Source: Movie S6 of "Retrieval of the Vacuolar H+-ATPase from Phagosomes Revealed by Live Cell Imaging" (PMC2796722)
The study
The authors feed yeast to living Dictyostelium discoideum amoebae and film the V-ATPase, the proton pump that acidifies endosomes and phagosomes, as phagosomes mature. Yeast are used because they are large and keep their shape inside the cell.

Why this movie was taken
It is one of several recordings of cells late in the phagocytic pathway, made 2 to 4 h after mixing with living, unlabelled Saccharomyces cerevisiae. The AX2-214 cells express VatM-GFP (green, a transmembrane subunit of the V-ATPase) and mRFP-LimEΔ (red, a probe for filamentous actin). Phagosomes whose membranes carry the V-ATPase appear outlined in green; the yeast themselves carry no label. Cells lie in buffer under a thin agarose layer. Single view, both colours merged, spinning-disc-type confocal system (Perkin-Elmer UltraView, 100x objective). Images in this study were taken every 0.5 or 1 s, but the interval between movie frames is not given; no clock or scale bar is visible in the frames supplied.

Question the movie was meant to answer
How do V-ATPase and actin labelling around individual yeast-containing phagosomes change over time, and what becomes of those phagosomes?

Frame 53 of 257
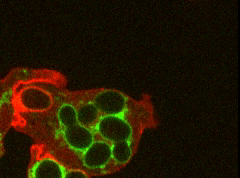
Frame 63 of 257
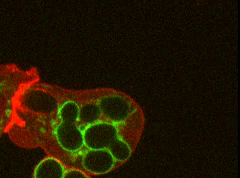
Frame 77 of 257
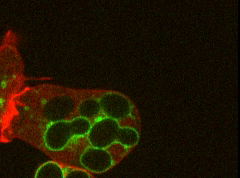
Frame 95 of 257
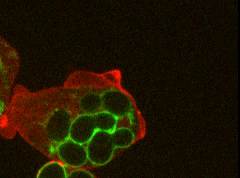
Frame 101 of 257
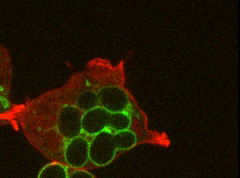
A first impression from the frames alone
Pump loss and expulsion happen in opposite order: first to lose VatM is last out. Seen: by the tracked notes, the smaller phagosome loses most of its VatM over about 53-77, yet stays inside until about 208-211. The larger loses VatM only over about 117-137 and opens at about 173-177. The lag is therefore roughly 130 frames for one and 40 for the other. Established: pump retrieval precedes exocytosis. Inference: pump loss may license a phagosome for release without setting a fixed timer. A second gate, such as cortex access, completed neutralisation, actin or a usable exit site, could decide when it leaves.

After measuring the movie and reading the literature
Two "phagosomes" are probably one budded yeast
In this one cell, the two compartments said to lose their proton pump and leave in opposite order are very probably the mother and bud of one yeast in a single phagosome, with no detectable difference in when each lost most of its pump and with the mother end emerging first.

The finding says two neighbouring phagosomes lose the proton pump in one order and leave in the reverse order. The decisive test, a 3D view of the neck or a dye for the lumen, cannot be run on this single-plane movie. What can be tested points to one budded yeast in one phagosome (1 pair, 1 cell; about 0.9).

The two profiles stay 26.6 px apart, SD 0.80, over 230 frames and 132 degrees of turning. In 140-frame windows their SD is 0.61-0.80; eight non-partner pairings in the same cell give 1.44-16.4. This is not decisive alone, because in S5 a mother and a separate neighbouring phagosome gave 1.20. Other evidence agrees. The object outside is a joined figure of eight, 25-27 px apart in frames 240-256, although four earlier fits failed. Actin assembling before release brightens the free contours but hardly the contact. A green line between the profiles argues the other way, but S7's known budded yeast has one too.

The early pump loss of the small profile is largely a bright neighbour moving away. In clean windows before and after, its ring reads 21.4 and 19.9. Half-loss is frame 157 (152-171) for the small and 156 (144-164) for the large. An unfiltered fit puts the small one about 9 frames earlier (147 +/- 8 against 156 +/- 3), and it starts dimmer, so a modest difference is not excluded. The claimed lags of 130 and 40 frames are.

The exposure order is seen: large at about 173-178, small at about 205-211, roughly a minute at about 2 s per frame by figure matching. Sequential emergence is normal for one budded yeast: in S7 the bud is out at about 463-467 and the mother at about 480-490, the opposite lobe order. Figure 8 appears mother-first. So no fixed lobe order is supported.

The source fits this reading. Its yeast bud but are impaired in division. Figure 3B's legend counts four labelled phagosomes, which requires the pair to be one, and circles a single exocytic phagosome. The nearest other paper, on two-lobed yeast, treats them as one particle.

Seen: tight spacing, joined expelled object, no detectable half-loss difference, later exposure of the small end. Inferred: shared membrane and lumen, and that a bulky second lobe explains the delay. Untested: any release gate. Nothing new is left beyond a single description of lobe-by-lobe actin and exit.

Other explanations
1. Two yeasts in one multi-particle phagosome (about 0.05). For: Figure 8 describes a shared compartment releasing yeasts in turn, with sealing behind the first. Against: joined after release, tight spacing while turning. It would also remove the claimed reversal.

2. Two independent phagosomes with a second release gate, the first reader's view (about 0.05). For: green line between them, about 30-35 frames between exposures, small ring dimmer at the start, and an unfiltered small half-loss about 9 frames earlier (147 +/- 8 against 156 +/- 3). Against: spacing, joined object outside, actin absent from the contact, the legend's count. Even if separate, the claimed lags of 130 and 40 frames are not supported: measured half-loss to exposure is about 50 and 20 frames.

3. A local, earlier pump loss at the bud end of one phagosome. For: small ring lower from the start; the S5 bud reads below its mother (27 against 38, frames 21-30). Against: the S5 mother is contaminated by vesicles (+23 to +52 outside), and the S6 hump follows a bright neighbour. Undecided.

4. Focus or bleaching. Against: the central ring is steady. The bottom ring dims by about a third, so some focus or brightness change exists, but both profiles of interest fall by 60-85%.

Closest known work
PMC2796722 (source, opened): nearest known work. Same recording, same pump removal, actin and release, treated as one phagosome; Figures 4 and 8 show budded yeast leaving. Nothing biological is left as new except an uncounted description of which lobe emerges first.

PMC3022777 (opened): Dictyostelium with budding-arrested two-lobed yeast treated as one particle; about uptake, with one movie of carcass release.

PMC5900056 (opened): V-ATPase removed before exocytosis of Cryptococcus; release order between phagosomes not seen in the passages read.

PMC5450189 (abstract only): exocytosis mutants after neutralisation. PMC3105540 could not be opened.

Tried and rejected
Left-bud track jumped to the newly eaten yeast; unused. Ring minus outside cytosol and all-direction ring intensity are driven by bright neighbours. S5 mother-versus-bud pump timing is contaminated by a vesicle cloud. S7 pump timing was not measured, since FITC and vesicles share the green channel. Automated spacing after exit worked only for frames 240-256. Rigid spacing as a stand-alone test was downgraded after the S5 neighbour result. A fixed bud-or-mother exit order was dropped after S7. Searches gave no closer paper on release order.

